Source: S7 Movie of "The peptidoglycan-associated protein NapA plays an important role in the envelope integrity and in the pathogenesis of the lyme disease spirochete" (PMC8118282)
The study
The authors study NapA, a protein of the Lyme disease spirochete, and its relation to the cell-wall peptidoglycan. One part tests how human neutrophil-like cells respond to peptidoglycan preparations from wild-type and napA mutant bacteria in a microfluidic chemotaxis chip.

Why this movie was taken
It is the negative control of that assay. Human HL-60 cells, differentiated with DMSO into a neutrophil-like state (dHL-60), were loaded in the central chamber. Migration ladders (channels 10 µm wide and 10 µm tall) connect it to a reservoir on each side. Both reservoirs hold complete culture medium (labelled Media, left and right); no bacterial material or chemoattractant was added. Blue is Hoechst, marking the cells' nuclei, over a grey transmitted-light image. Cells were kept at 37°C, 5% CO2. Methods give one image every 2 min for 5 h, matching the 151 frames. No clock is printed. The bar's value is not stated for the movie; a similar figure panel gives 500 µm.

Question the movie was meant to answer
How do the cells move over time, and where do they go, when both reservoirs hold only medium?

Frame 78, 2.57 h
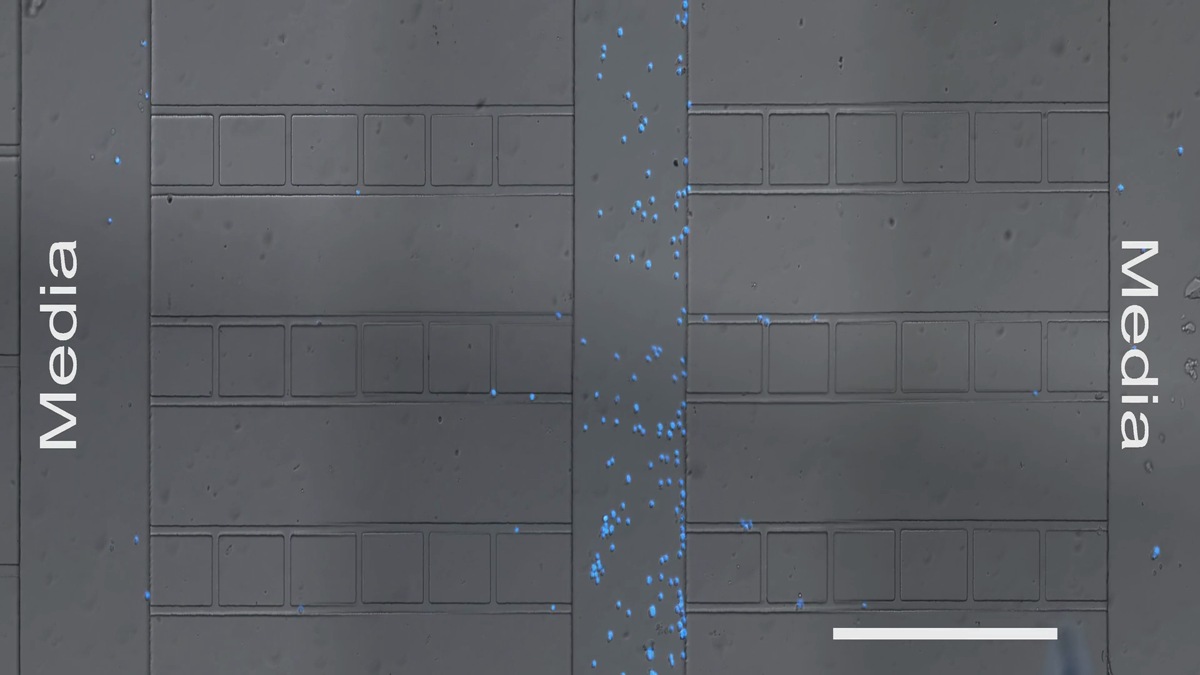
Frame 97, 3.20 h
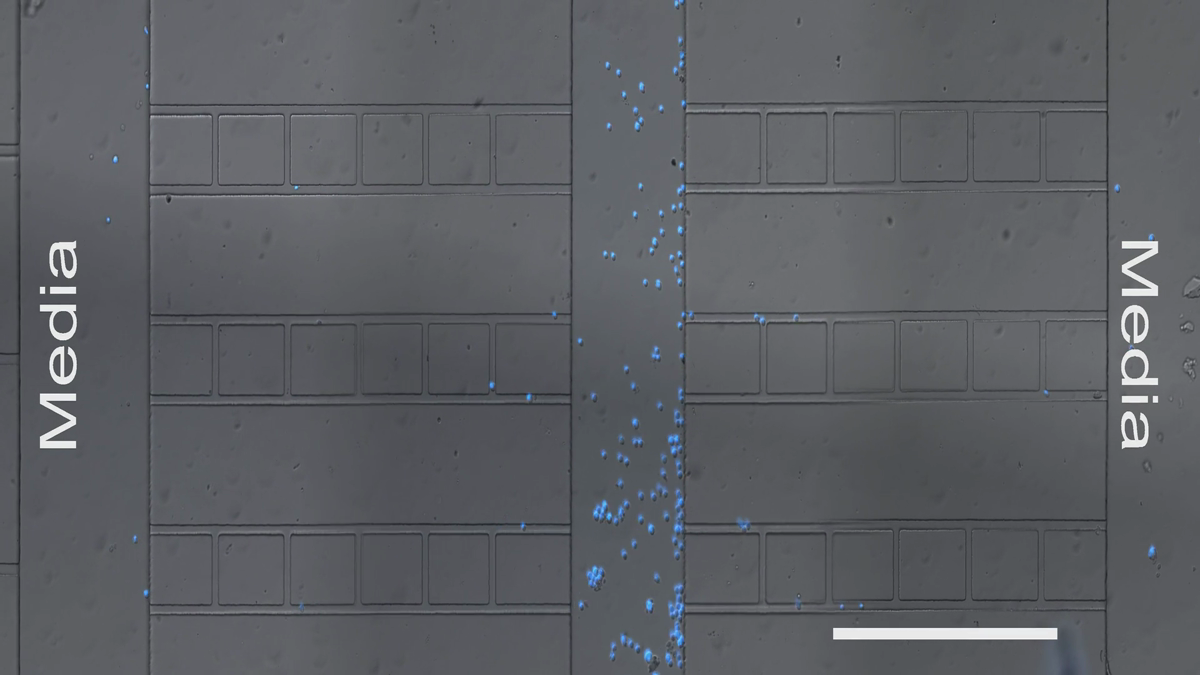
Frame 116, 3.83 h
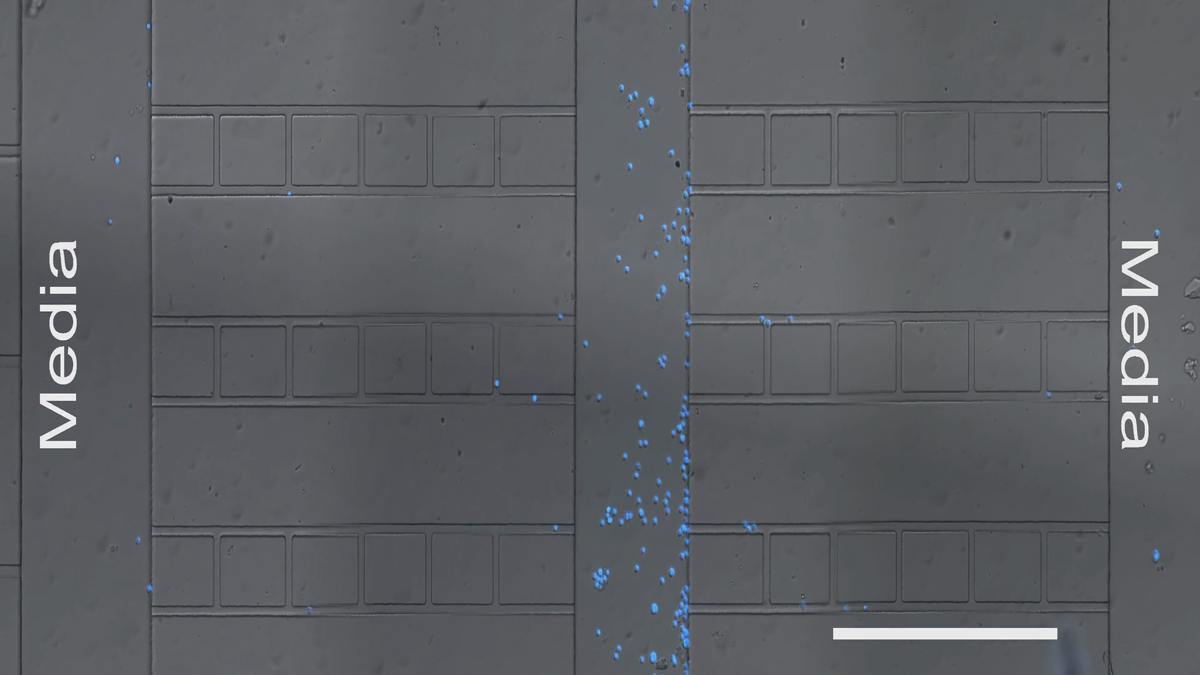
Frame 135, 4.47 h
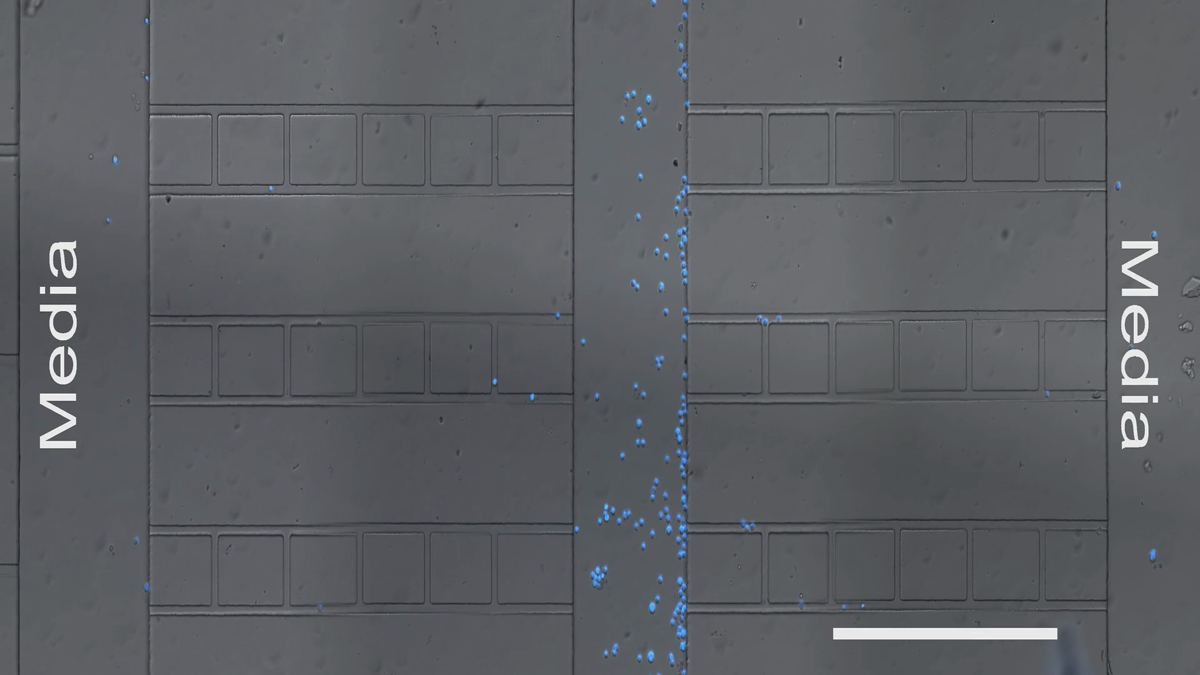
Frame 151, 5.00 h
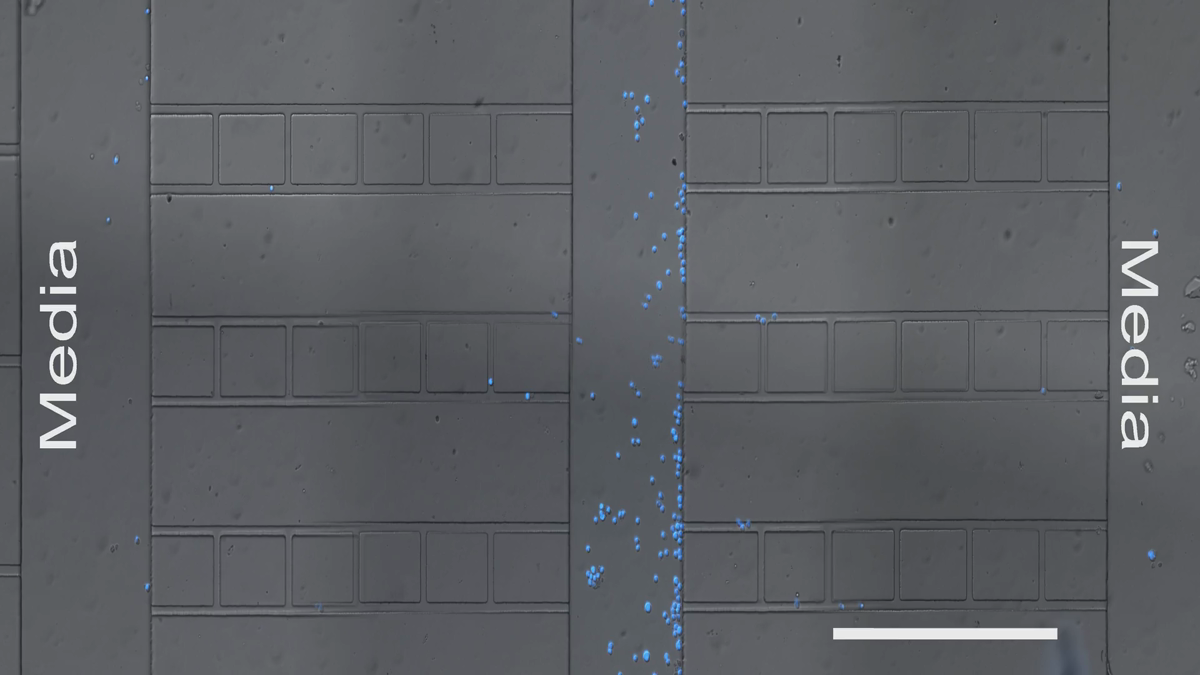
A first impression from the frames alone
One cell creeps slowly but without reversal for about two hours and keeps its speed after leaving the channel. The frames show this nucleus moving chamberward from roughly 140-150 µm inside the rail at 2.83 h to the mouth at about 4.2-4.3 h, near 1.7 µm/min (500 µm bar assumed). No reversal shows in the sampled frames. It then moves along the chamber wall at about the same speed. Nearly all other ladder nuclei are still, so a field-wide shift cannot explain it. Other work links cell speed to persistence, with slow cells repolarizing more often, so a cell more than tenfold slower than the early runners and yet this persistent is unexpected. Flow through the rail is the main alternative. Keeping the speed after a change of geometry and direction favours crawling. My guess is that polarity survives late in some cells while front advance weakens, so the 'weak or short-lived front' reading in the notes may join two separate failures.

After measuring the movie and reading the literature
Slow steady returning cell may be drifting passively
One neutrophil-like cell really does glide steadily back out of a side channel for about 80 minutes, but a second cell does the same and, once outside, both take the course of the other moving cells and of loose debris, so passive drift is more likely than unusually persistent slow crawling, although nothing inside the channel itself could test this.

What cannot be tested comes first: no bead or debris was seen inside the rail, so whether this cell was carried or crawled there is inferred.

The first reader saw one nucleus in the left lower ladder creep back to the chamber without reversing and keep its speed outside, and read it as a slow, strongly polarized crawler.

The motion is real in this one cell. After removing layer jitter it covers about 65 px (145 µm) from frame 85 to 127 at 1.67 µm/min, with 1 of 42 steps backward beyond 1 px and a straight-line scatter of 1.12 px against 0.63-0.95 px for stuck nuclei. It is one cell throughout.

Two parts of the description change. The cell had entered from the chamber at about frame 70, run outward to the first rung at roughly 12 µm/min with a changing nucleus, and stalled before the slow return. And it does not follow the wall afterwards: it heads right and down into the chamber.

That course is shared. Of 31 late chamber movers, 31 go down and 24 right (R 0.89, median 1.15 µm/min). A second cell from the same ladder stalls, slides out at about 2 µm/min and drifts the same way. Both anucleate objects followed by eye go right and down; automatic tracking of them failed. Debris does not crawl, so the chamber stretch is best explained by flow or rolling, and continuity through the mouth suggests the same in the rail.

Evidence against: only 29 of 127 late chamber tracks move; 11 of 12 tracks near the exit are the still ones, the other being the target; a nucleus in the same rail hardly moves; two right-rail cells slide left. In the fMLP movie 12 of 13 net-moving ladder tracks go away from the chamber, one slowly and for 261 µm, so slow one-way crawling is possible in this chip.

In the other movies scored, chamber movers share a direction in 4 of 4, and ladder tracks are mainly chamberward in S3 (8/10), S4 (16/18) and S5 (22/26 listed), not in S1 (1/13). S6 could not be scored.

The source passages and all its migration figures plot percent, counts and velocity, not returns or drift. The nearest opened paper, PMC6422936, uses the same chip and does not describe this in the passages read.

Verdict: real movement, probably passive (about 70%), crawling not excluded. Beads in the rail or an actin reporter would settle it.

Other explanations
(a) Slow persistent crawling with preserved polarity (first reader): about 20%. For: no tracer in the rail, still cells nearby, a slow one-way track toward fMLP in S1. Against: near-linear path, a second cell doing the same, and a later course shared with movers and debris.
(b) Active return toward the cell-rich chamber (self-made cue): about 8%. For: chamberward bias on both sides in S3, S4 and S5. Against: the later match to drift and debris.
(c) Gravity rolling on a tilted chip alone: part of the passive class. For: right-down course, cells gathering on the right wall. Against: leftward sliders.
(d) Stage or layer shift: <1%. Stationary nuclei shift under 4 px in x against 85 px for the target.
(e) Identity swap: <2%; the nucleus is isolated and followed through.

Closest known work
PMC6422936 (opened, keyword passages), nearest: same chip and dHL-60 cells; spontaneous migration without attractant, oscillatory and non-directional counts, mean speeds about 8.5-10.5 µm/min. Differs: no slow steady return or drift in those passages.
PMC8595366 (opened, keyword passages): HL60 cells in straight channels; weakly polarized, slower cells reverse more readily on rear stimulation. Differs: optogenetic input, serum gradient; no drift.
PMC8653704, PMC7804120 and PMC6722731: search results only, not opened.
Left as new: no biological claim; only a caution that tracks near 2 µm/min in this chip may include drift.

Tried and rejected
Transmitted-light registration alone gave false back-and-forth steps because the blue layer shifts separately; replaced by blue stationary nuclei. Nuclear brightness and area were nearly constant during the return, so no death claim. Automatic debris tracking failed, once by latching onto the wall. Median chamber velocity late is near zero because most cells are stuck, so movers with net >22 µm were used. Chamber limits in other movies were automatic and too wide in S3, so its mover count is approximate. S2 was not opened (limit of five). Correction to my first version: S6 was opened but its result was never displayed, so it is not counted, and S3 ladder tracks are mostly chamberward, not few.

